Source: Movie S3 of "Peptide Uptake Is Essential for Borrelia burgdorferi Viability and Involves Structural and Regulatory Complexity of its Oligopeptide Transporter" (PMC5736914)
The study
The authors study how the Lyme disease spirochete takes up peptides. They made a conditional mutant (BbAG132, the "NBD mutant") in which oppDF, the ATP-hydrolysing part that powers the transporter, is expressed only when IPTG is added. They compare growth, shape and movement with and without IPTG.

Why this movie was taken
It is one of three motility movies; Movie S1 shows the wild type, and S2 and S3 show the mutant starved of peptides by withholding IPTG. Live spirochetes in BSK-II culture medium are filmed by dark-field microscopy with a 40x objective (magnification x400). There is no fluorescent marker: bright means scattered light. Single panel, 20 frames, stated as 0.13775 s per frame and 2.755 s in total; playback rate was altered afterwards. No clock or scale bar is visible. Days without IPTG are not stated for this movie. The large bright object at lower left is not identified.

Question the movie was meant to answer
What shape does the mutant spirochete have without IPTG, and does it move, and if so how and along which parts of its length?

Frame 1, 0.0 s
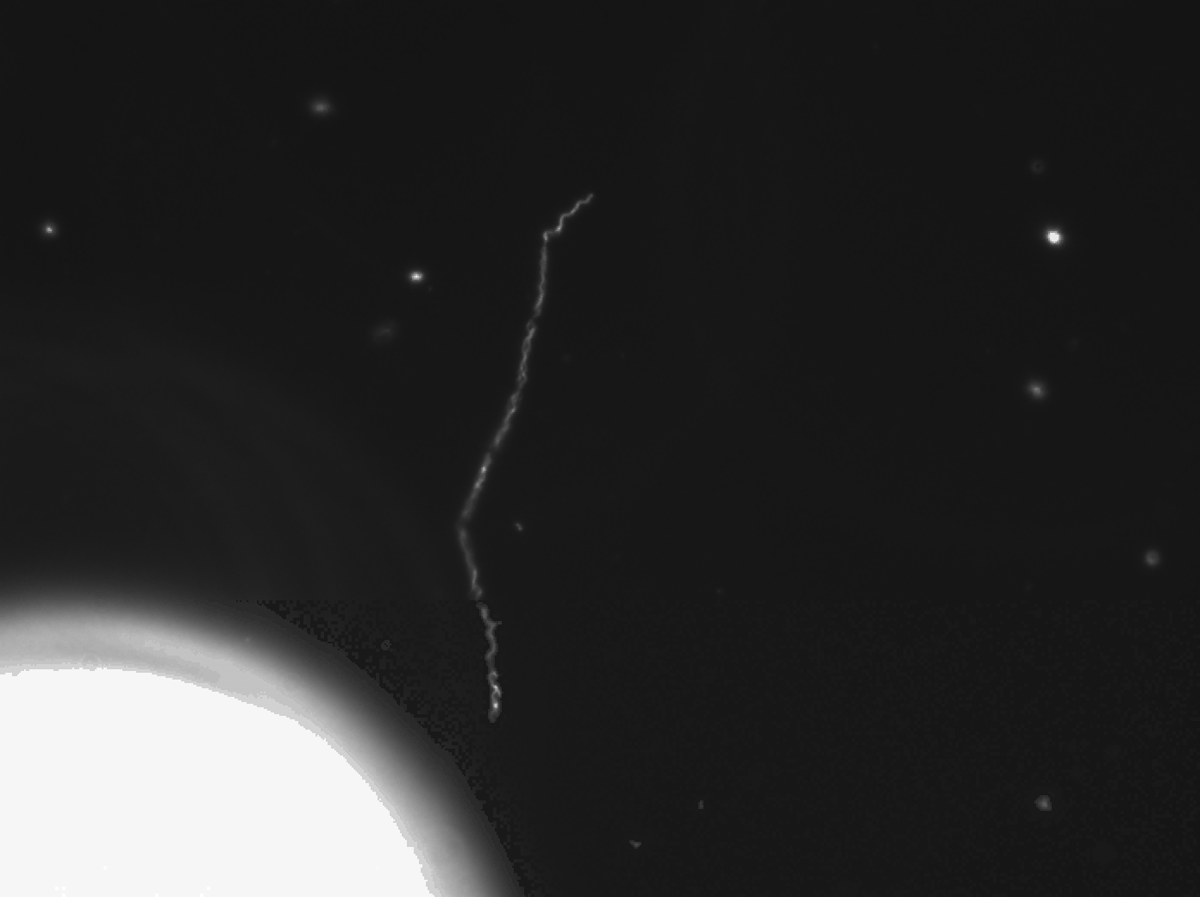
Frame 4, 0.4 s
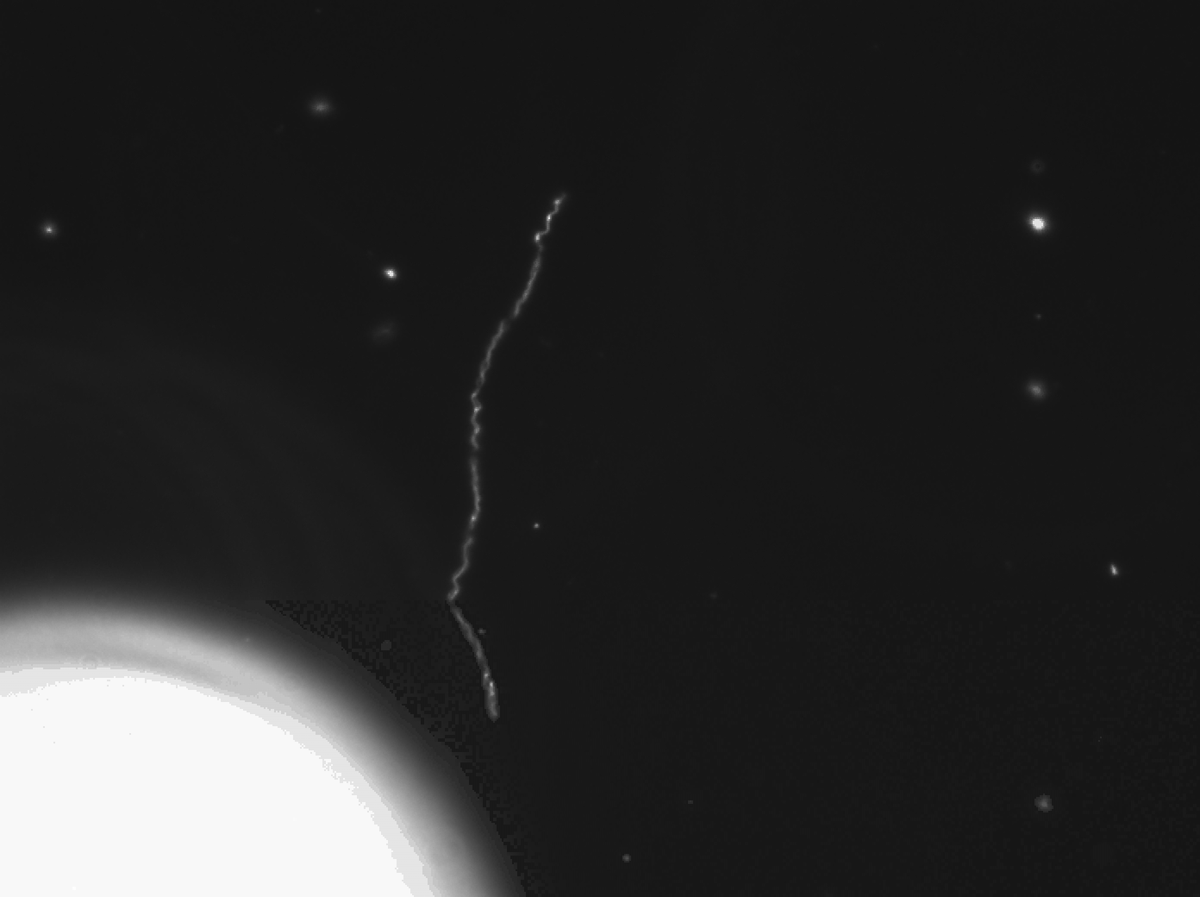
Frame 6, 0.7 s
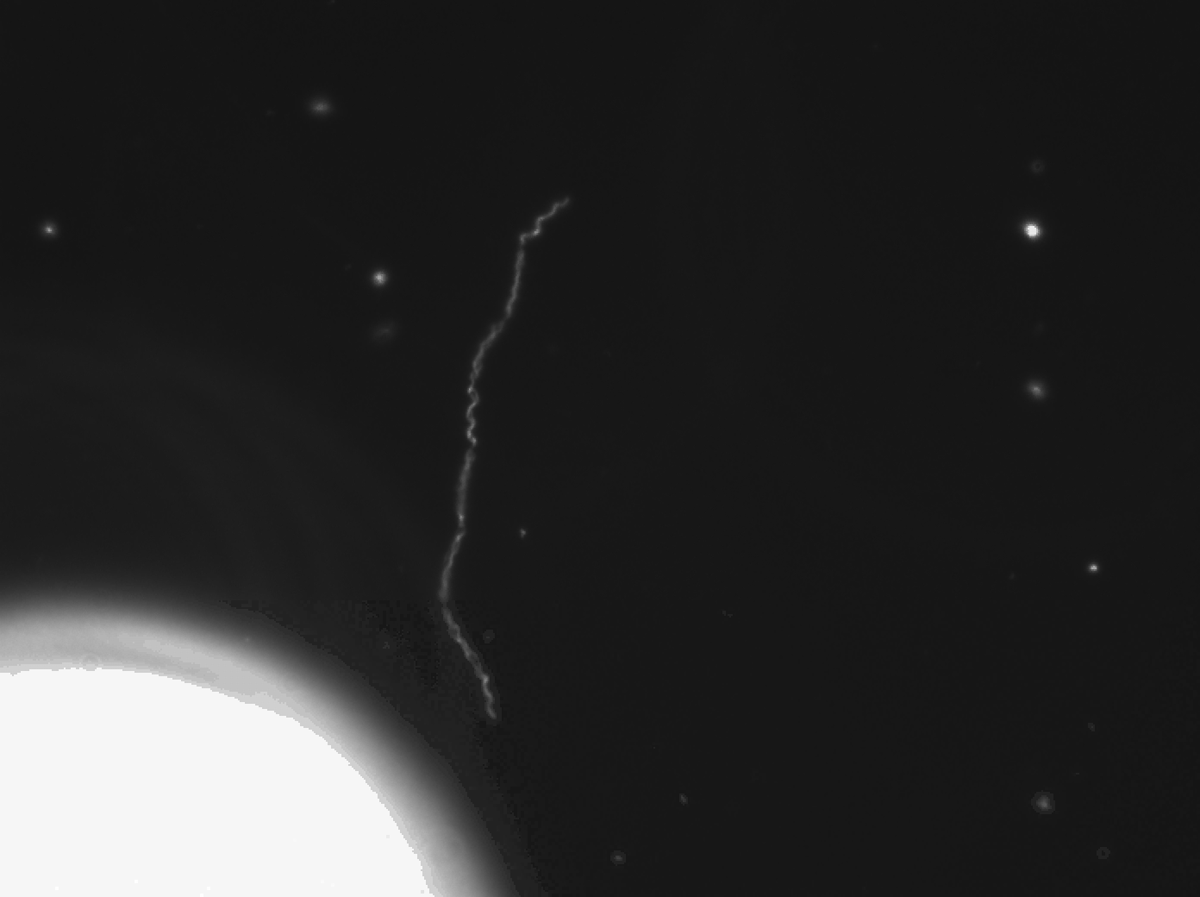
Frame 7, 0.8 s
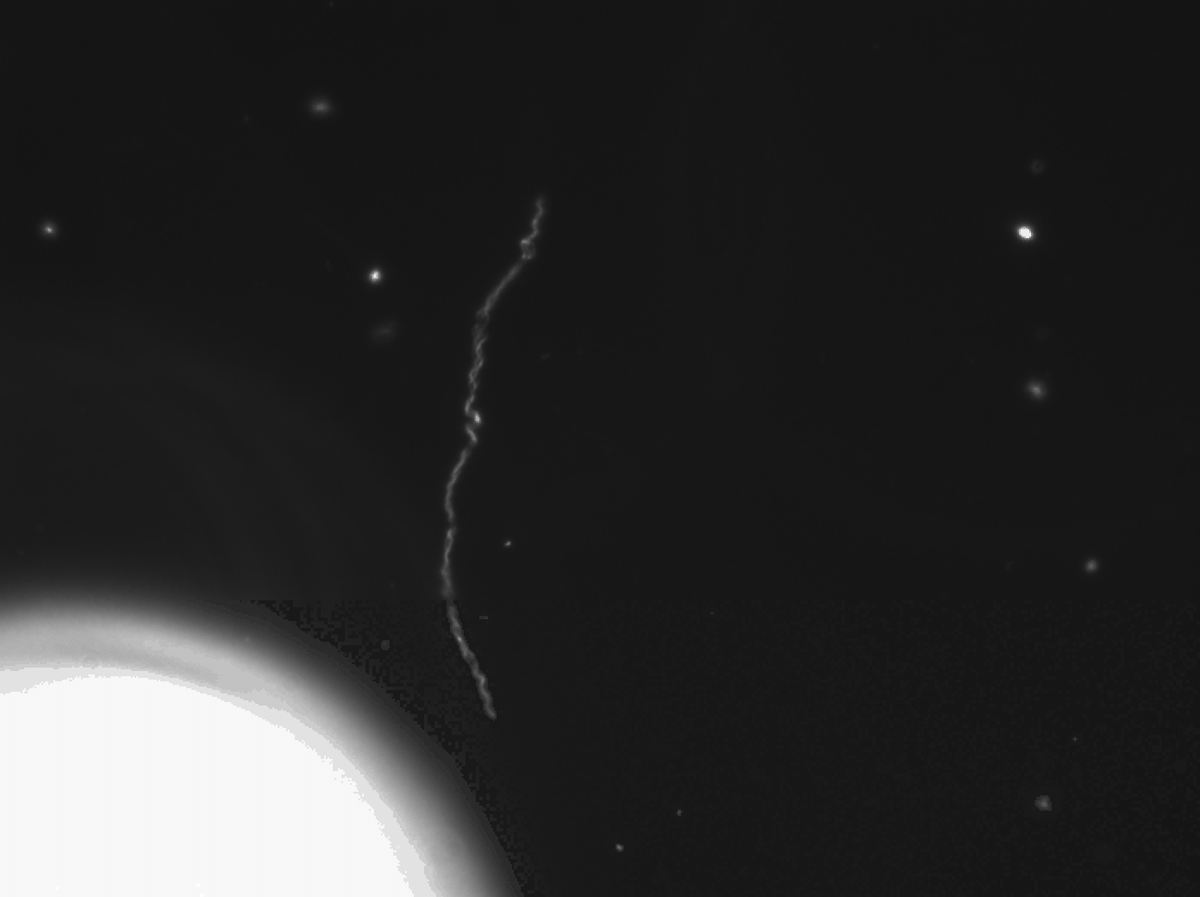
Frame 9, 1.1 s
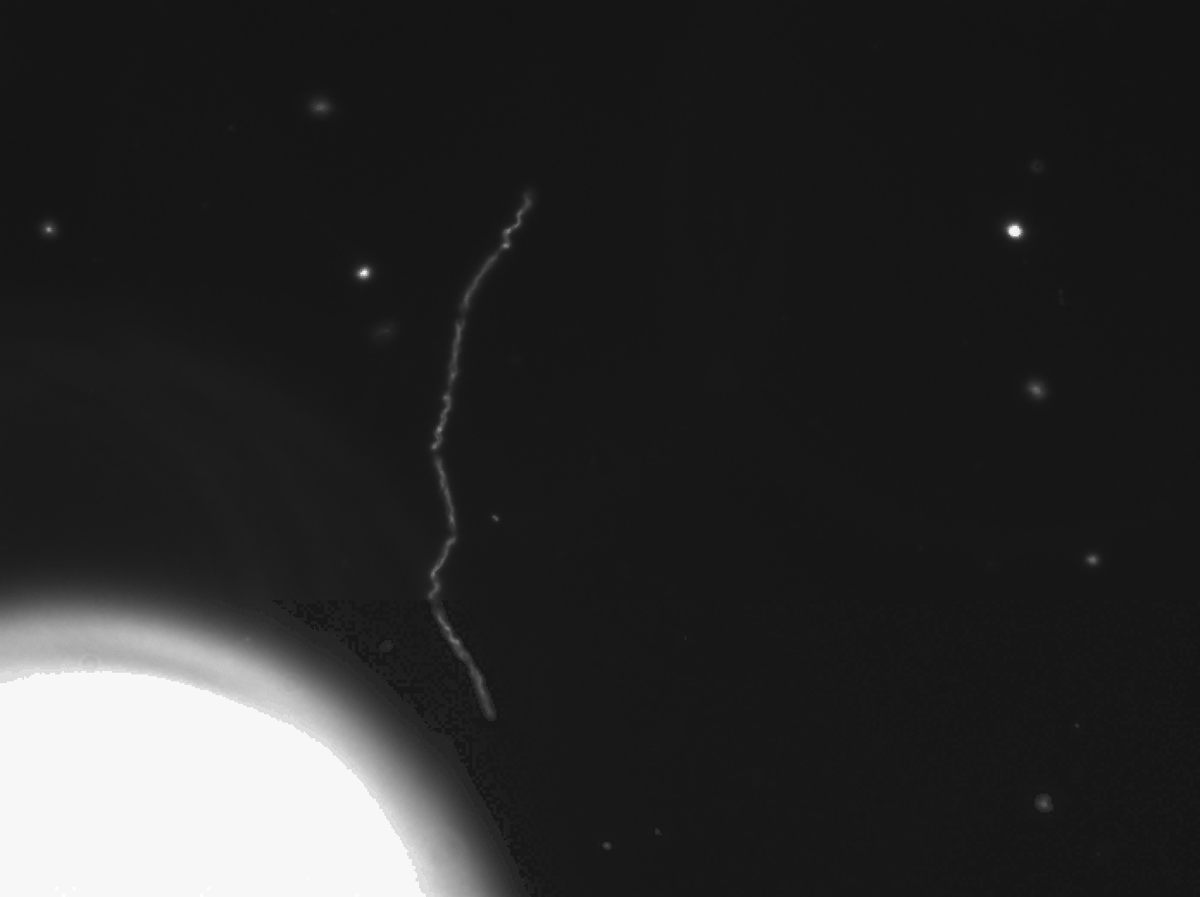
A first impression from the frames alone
A filament divided into eight near-equal segments by gaps that stay fixed to the cell. Seen: seven short dim gaps stay at about eighths of the length while the body bends, straightens and drifts. They are dim whether bent or straight, so nodes of a moving wave or turns out of focus explain them poorly. Per the notes, the wild-type cell in Movie S1 is about one-fifth as long and lacks them. Known: B. burgdorferi marks future division sites at mid-cell and quarter positions (PMC13393453). Inference: three rounds of growth without separation would give eight units, so starvation may block separation while site placement continues. Against this, septa were not seen in elongated Opp-starved cells (PMC12830385), so the gaps could instead be breaks between flagellar bundles.

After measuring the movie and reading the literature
One starved Lyme spirochete showing eight segments
In the one full-waveform starved Lyme spirochete filmed, seven dim joints stay fixed to the cell and divide it into eight roughly similar lengths; whether these are division septa, which the paper says are absent, is untested.

What is not tested comes first. No label, electron microscopy, second full-waveform cell or recovery experiment is available here, and the authors, who examined starved cells at higher magnification, reported no septa. Everything below concerns one filament filmed for 2.6 seconds.

When Borrelia burgdorferi cannot take up peptides it grows very long. In Movie S3 such a cell kept its wavy shape, and the first reader saw seven dim gaps dividing it into eight parts. These are real. In 17 of 18 traced frames all seven are found, and in the remaining one six. Their positions vary by 0.4-0.7% of length while the body bends and its upper part sweeps across the field. Scattering falls to 0.25-0.56 of the cell's median, whereas segment interiors seldom fall below 0.8, and depth does not depend on bending. A moving wave, defocus or the compression edge beside gap 6 cannot produce this.

The spacing is roughly even (CV 11%), but the lower gaps miss exact eighths by up to a quarter of a segment. Adjoining segments can differ in shape, one wavy and one straight, without correlation; this test is weak, and bending is only modestly and broadly greater near gaps. The paper reports the movement itself: such mutants 'oscillated in segments of approximate wild-type length'. It does not mention joints. Segments here are two-thirds of the one filmed wild-type cell, which has no comparable gap. The flattened starved cell of Movie S2 lacks a regular series of deep gaps, though it has fixed shallow dips on an uncertain background.

What are the joints? In the paper's Fig 5D, arrowed septa of a flagella-less mutant look similar, and the flagella-less lengths between them stay bright. That makes a thinned division site more likely to me than a mere break between flagellar bundles, about 55% to 33%. The comparison is by eye, and the authors' statement, repeated in 2025, counts against it. Cells stuck end to end are not excluded.

The nearest opened paper, PMC12830385, shows septation at regular intervals in another starved mutant, explains it by lost motility, and contrasts it with this one. Growth zones at halves and quarters are also known. What remains new is narrow: one motile, peptide-starved filament with seven fixed dim joints, where the paper describes cells without septa. Three rounds of growth, division-site identity and starvation as the cause are inference. Counting joints in many full-waveform cells, with membrane and new-wall stains, would decide.

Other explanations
1. Breaks between flagellar bundles in one undivided, unconstricted cell, with motors at future division sites (about 33%). For: the authors' no-septa statement; separate beating follows directly. Against: flagella-free stretches elsewhere are not so dim, by eye only. Not excluded.

2. Separate cells stuck end to end (about 9%). Against: seven joints hold through 2.6 s of bending, and the authors describe progressive elongation. The history of this cell is unknown, so not excluded.

3. Wave nodes or turns out of focus (about 2%). Against: position SD 0.4-0.7% of length; depth unrelated to bend.

4. Codec, sensor or repeated-frame artefact (about 1%). Against: gaps move with the cell through the image, gaps 1-5 lie above the block edge, and non-blank frames all differ.

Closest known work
Nearest opened: PMC12830385 (passages read). Starved bb0401 conditional mutant keeps planar waveform and shows septation at regular intervals, read as chains like flaB. Same: regular joints in a starved elongated B. burgdorferi. Differs: that mutant has little or no motility, and the authors contrast it with the Opp mutant, where septation 'could not be visualized'. What is left as new: one motile Opp-starved filament with seven fixed dim joints.

PMC5736914 (source, opened): same movie; reports oscillating segments, denies septa.

PMC13393453 (passages read): growth zones at 1/4, 1/2, 3/4; zonal growth persists in a subset of elongated piperacillin-treated cells. No eight-unit pattern in the passages read.

PMC13712777 (passages read): FlhG links flagella to the division site; its loss gives elongated rods with irregular septation.

PMC7851697 (passages read): FtsI depletion gives filaments; no regular gaps in the passages read.

PMC8517470 (passages read): no matching chain description.

PMC27121 (delta-flaB, 2000): not in the open collection; known only through the two papers above.

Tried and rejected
Wave nodes or defocus: rejected by fixed positions and no relation of depth to bend. Codec edge: affects image quality at gap 7 and beside gap 6, cannot explain gaps 1-5. First trace failed on frames 2 and 18-20 because of the narrow crop; repeated, only frame 20 failing. Exact eighths: not supported for gaps 5-7. Sharp hinges at the gaps: not supported, bending is raised broadly. Micrometre conversion: avoided, no scale is given for the movies. Movie S2 dips: counted neither as support nor as a clean negative. Literature searches returned no description of motile, regularly gapped chains under Opp starvation; only open papers were searchable.

